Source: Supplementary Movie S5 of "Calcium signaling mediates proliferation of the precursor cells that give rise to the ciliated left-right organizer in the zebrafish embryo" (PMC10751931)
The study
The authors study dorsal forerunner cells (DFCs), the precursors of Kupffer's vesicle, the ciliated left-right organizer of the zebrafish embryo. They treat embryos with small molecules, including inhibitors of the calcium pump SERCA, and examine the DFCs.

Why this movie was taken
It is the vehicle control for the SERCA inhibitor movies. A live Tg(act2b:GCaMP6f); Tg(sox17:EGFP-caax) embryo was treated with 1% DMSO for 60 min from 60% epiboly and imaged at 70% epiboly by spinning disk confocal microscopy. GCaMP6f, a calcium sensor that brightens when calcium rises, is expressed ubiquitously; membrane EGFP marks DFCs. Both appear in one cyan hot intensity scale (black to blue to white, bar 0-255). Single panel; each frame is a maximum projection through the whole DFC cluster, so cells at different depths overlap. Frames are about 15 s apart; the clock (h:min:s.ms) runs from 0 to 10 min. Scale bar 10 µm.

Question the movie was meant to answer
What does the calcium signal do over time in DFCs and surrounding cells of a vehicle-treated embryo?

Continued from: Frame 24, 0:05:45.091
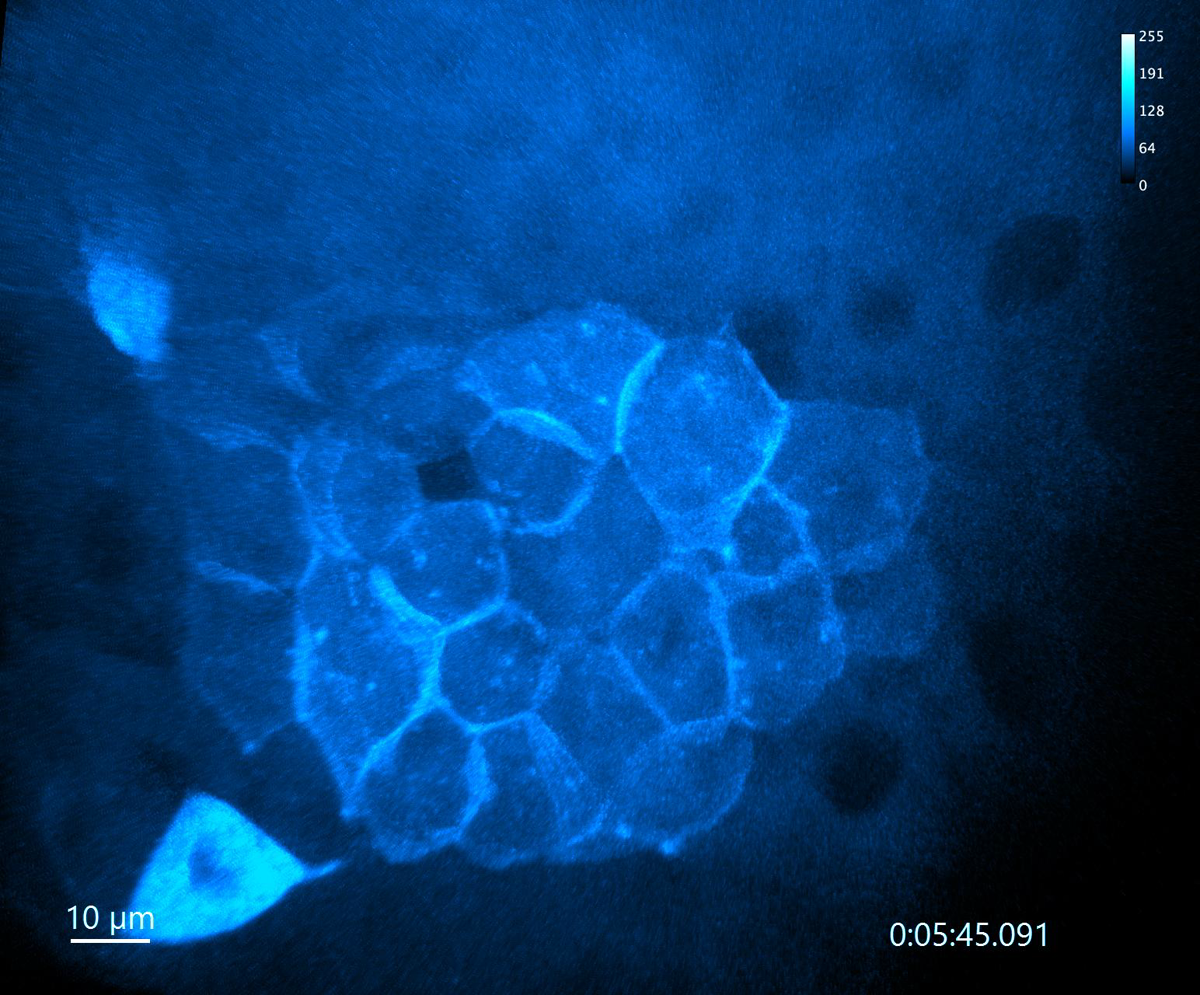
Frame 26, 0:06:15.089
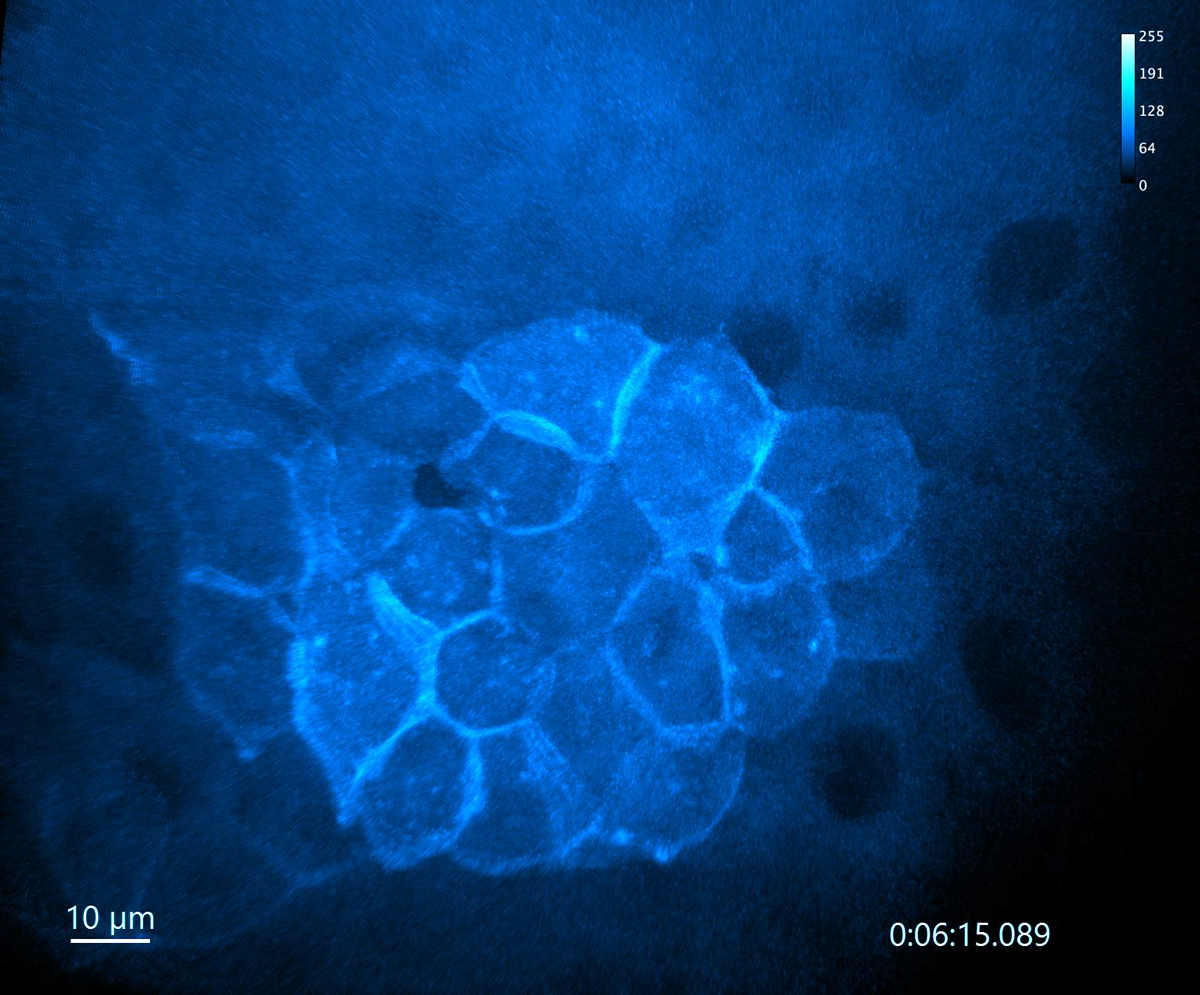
Both cells that were firing at 5:45 have cleared most of their calcium by 6:00, and no other cell has fired by 6:15. The tapered cell went from nearly saturated GCaMP6f signal to rest within one interval, so its whole rise and fall again fit within 30 s, consistent with working SERCA and membrane export. Its neighbours and the nearby DFCs stayed quiet, so the paired firing did not start a wave. Its thin process remains as a faint line reaching the cluster's edge, so it is a lasting extension that calcium only made easier to see.

The smaller cell near the blastoderm edge also dimmed, but a thin streak persists there, fading slightly further between 6:00 and 6:15. It is clearly dimmer than the sliver seen at 5:30, so that sliver was probably a calcium rise in a thin part of the cell that is always faintly visible, and this cell's transient may have lasted longer than the others.

Among the resting DFCs, the central gap stays open at 6:00, then narrows by 6:15 as the DFC below rounds up and a membrane extension, probably a lamellar protrusion from the adjacent DFC, reaches into it.

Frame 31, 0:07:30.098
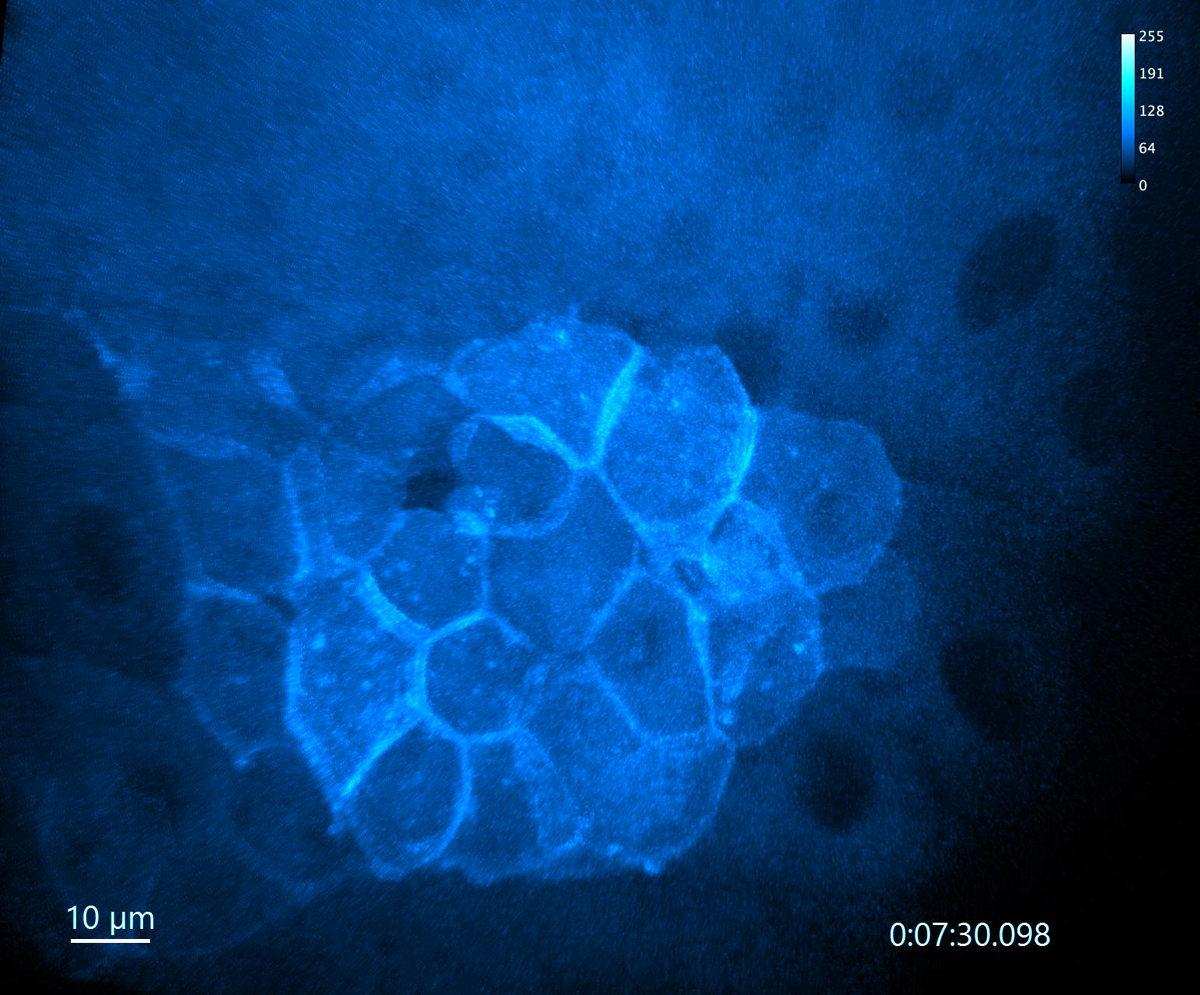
Calcium rises again within the DFC cluster's footprint, now more strongly. Near the vegetal-side edge, a region about 20–25 µm wide was quiet at 6:45, bright with GCaMP6f signal at 7:00 and near rest by 7:15, with a weaker return at 7:30. It includes the patch that rose at 1:45. The glow crosses more than one EGFP outline and curves around a dark oval, so a flat enveloping-layer cell is likelier than a DFC. Nearby, a small DFC on one flank brightens at 6:45 and 7:00, dims at 7:15 and brightens again at 7:30. Its EGFP outline frames much of that signal, but a wedge continues into the next DFC, so an overlapping cell is still possible.

At 7:15 another cell, roughly 20 µm across and lying outside the opposite side of the cluster toward the blastoderm, filled far more strongly, then cleared by 7:30. A broad cell beyond the small DFC's flank also brightened faintly at 7:15. Cells between these sites stayed quiet, so sporadic firing still fits better than a wave, and the rapid recovery again suggests effective clearance.

Among the other DFCs, the central gap narrows to a slit by 6:45 and reopens by 7:30, so contact remodelling continues without a visible local calcium spike.

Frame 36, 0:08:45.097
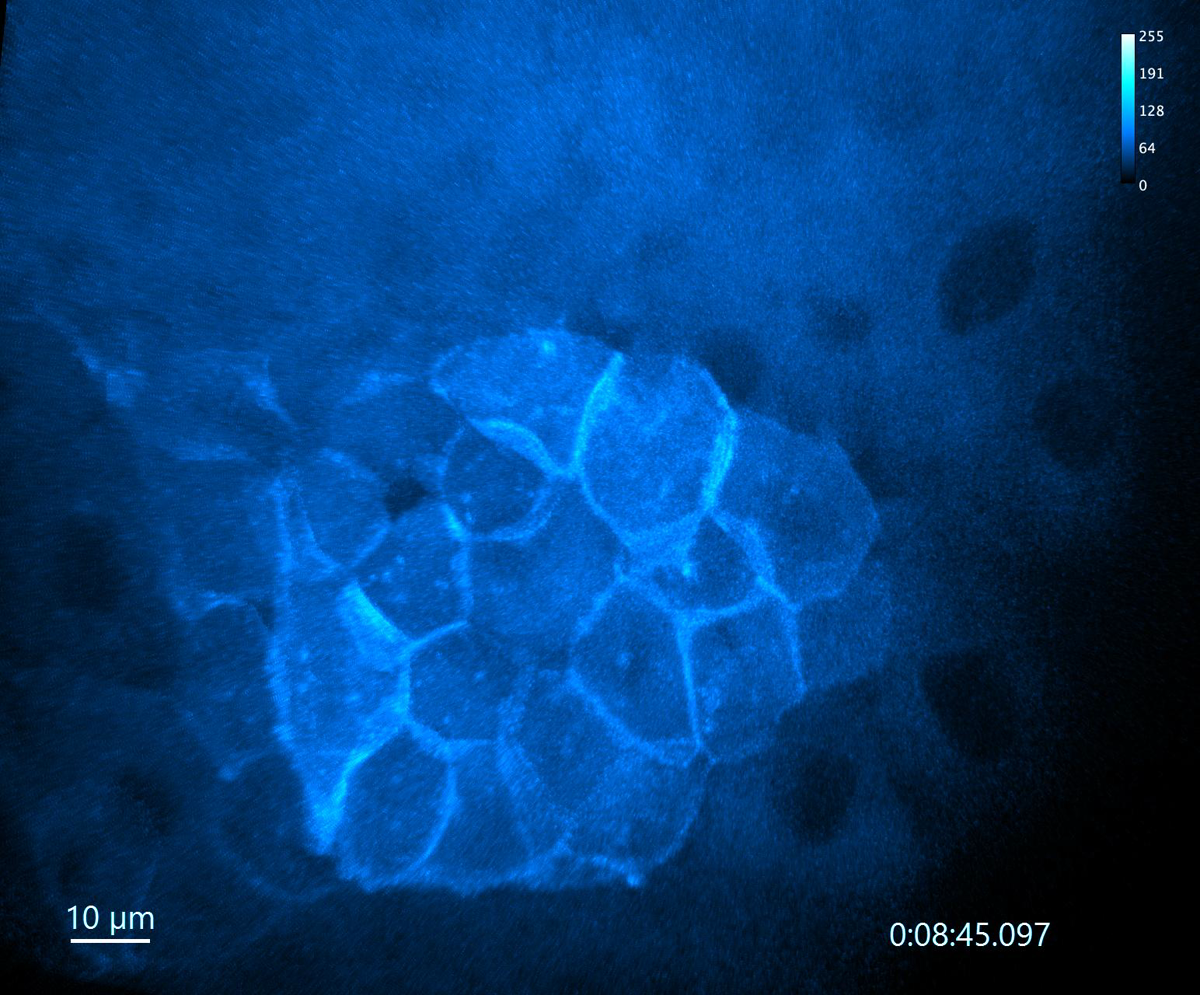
A broad cell overlapping the DFC cluster raises its cytosolic calcium and clears it, followed by two weaker rises. At 8:00 GCaMP6f signal fills a polygonal area about 30 µm wide at one corner of the cluster, quiet at 7:45 and back near rest by 8:15. The signal crosses several EGFP outlines instead of stopping at them and surrounds a darker oval, perhaps a nucleus, so a flat enveloping-layer cell is likelier than a DFC. At 8:30 a fainter glow about 20–25 µm wide appears near the vegetal-side edge and fades by 8:45. It has the same footprint as the 7:00 event, so the same cell has probably fired again. By 8:45 a small patch brightens at the corner that fired at 8:00. It extends beyond the EGFP-lined edge of the cluster onto previously dim ground and thinly along the vegetal border, which suggests a weak calcium rise in a flat cell visible only where brighter DFCs do not hide it. The quiet 8:15 frame and lack of a moving front favour separate firing over a wave, though a weak link is possible.

The DFCs keep remodelling: the central gap widens by 8:00–8:15 and then narrows, while stacked membranes on the opposite flank resolve into single contacts.

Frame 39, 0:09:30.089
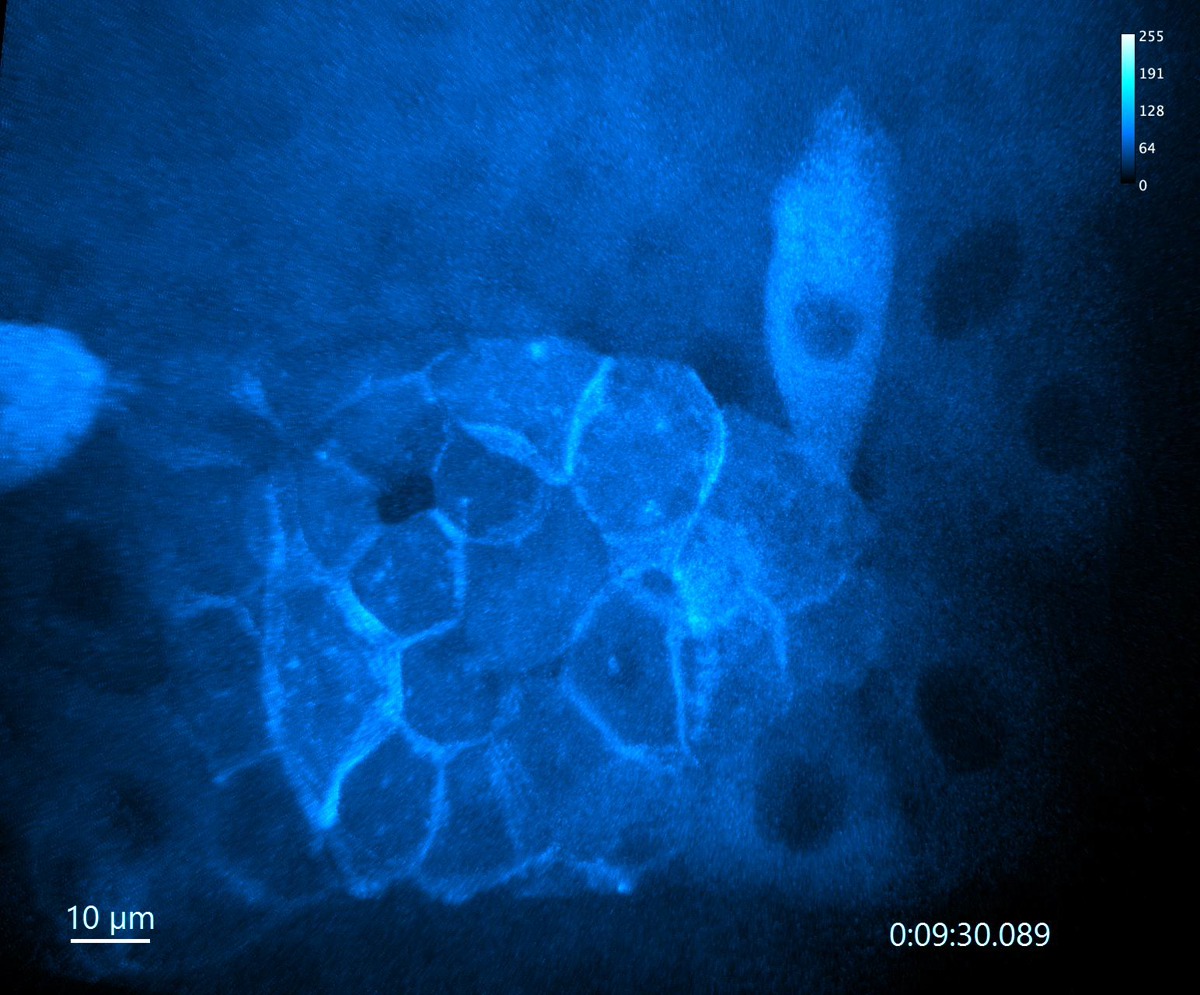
Calcium activity now picks up, with several cells outside the dorsal forerunner cell (DFC) cluster firing in quick succession. All was quiet at 9:00. At 9:15 a compact cell about 13 µm across fills with GCaMP6f signal at the cluster's blastoderm-facing edge, and a strip-like cell farther into the blastoderm brightens more weakly. Both clear by 9:30, again consistent with working pumps. By then an elongated cell, about 50 by 16 µm, and a cell beyond the opposite flank, cut off by the field's edge, have fired. The elongated cell's dark, probable nucleus was visible beforehand; its shape fits an enveloping-layer cell. The broad cell that fired at 3:30 also brightens again, far more weakly, around the same dark nucleus, so single cells can fire repeatedly.

The elongated cell's far end lies near the strip that fired earlier, so local spread is possible there, but the widely separated sites still argue against one wave.

Within the cluster, the small DFC that rose around 7:00–7:30 is dim at 9:15 and then covered by its strongest brightness yet, which blurs its outline and again continues as a wedge into the DFC below. This may be a repeated DFC calcium rise, but an overlapping cell could explain it. The central gap widens meanwhile.

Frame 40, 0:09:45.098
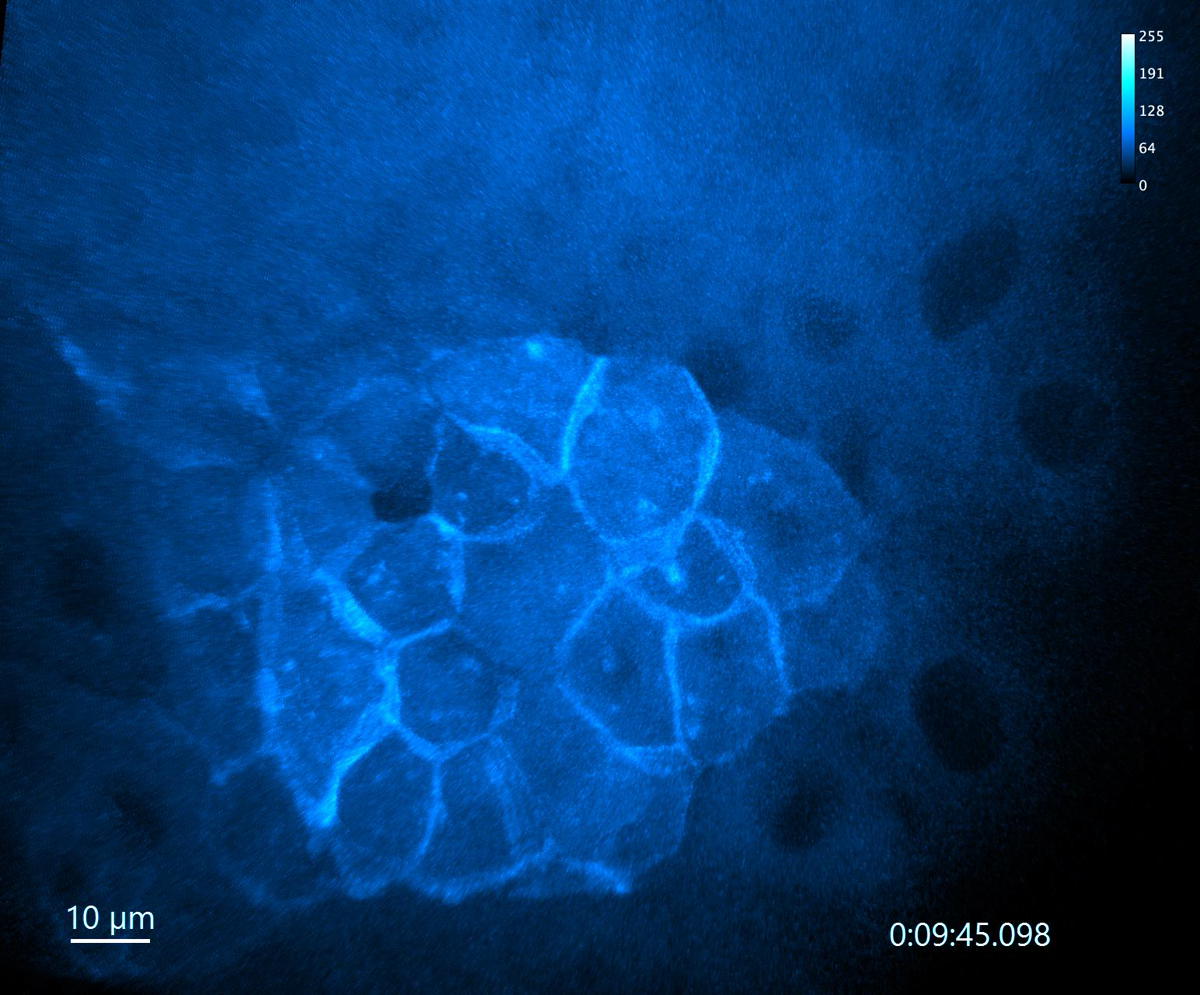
The burst of activity ends, as every cell that was firing at 9:30 clears its calcium within one interval. The elongated, probable enveloping-layer cell falls back to its dim resting level, leaving only its dark, probable nucleus discernible, and the cell at the field's edge disappears into the background. Rapid clearance after several near-simultaneous rises again fits working SERCA and membrane export. No new cell fires, so any local spread did not continue.

The small DFC also returns to a dim interior with a crisp EGFP outline. So rapid a reversal favours a brief calcium rise, but does not show whose. The weaker glow around the neighbouring dark nucleus faded too, exposing sharp DFC borders on that flank. That broad cell is an unlikely source of the small DFC's brightness, because its much stronger flash at 3:30 left the small DFC unchanged. A DFC transient or another, narrower overlapping cell remains possible.

A thin streak at the blastoderm edge beside the cleared cell at the field's edge was there before it fired, so it is probably membrane or a process rather than lingering calcium. The central gap stays open.

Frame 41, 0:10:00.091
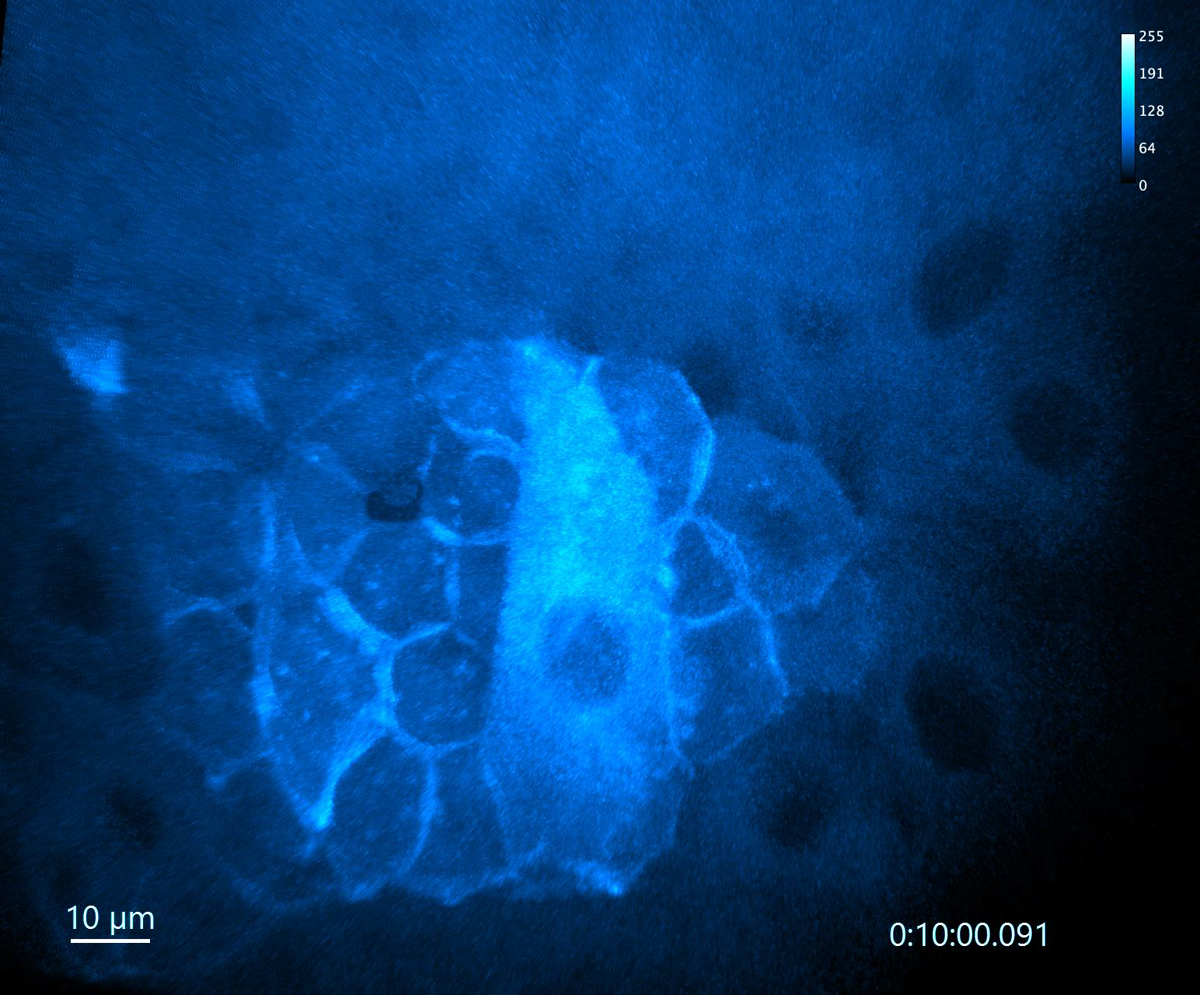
The burst noted at 9:45 had only paused: a large cell overlapping the dorsal forerunner cell (DFC) cluster now raises its cytosolic calcium within one interval. GCaMP6f signal fills an area about 70 by 22 µm around a darker, probable nucleus. It crosses several DFC outlines, so a flat enveloping-layer cell is likelier than a DFC. Its vegetal half covers the region that rose at 7:00 and 8:30, so those were probably weaker or partial rises in this same cell. Signal is stronger toward the blastoderm, perhaps because calcium rose there first or the cell is thicker there. DFCs beside it stay dim, with no sign of spread.

A small wedge at the blastoderm edge also fills, where the thin streak lay. Allowing for drift, it is the site that lit up at 4:15 and 5:45, so the same cell is probably firing a third time. A small looped membrane, probably a protrusion or bleb, now enters the central gap.

The movie ends before these two rises can clear. Overall, this vehicle-treated embryo shows sporadic, brief transients, mostly in surrounding or overlapping cells, with none firmly assigned to a DFC.

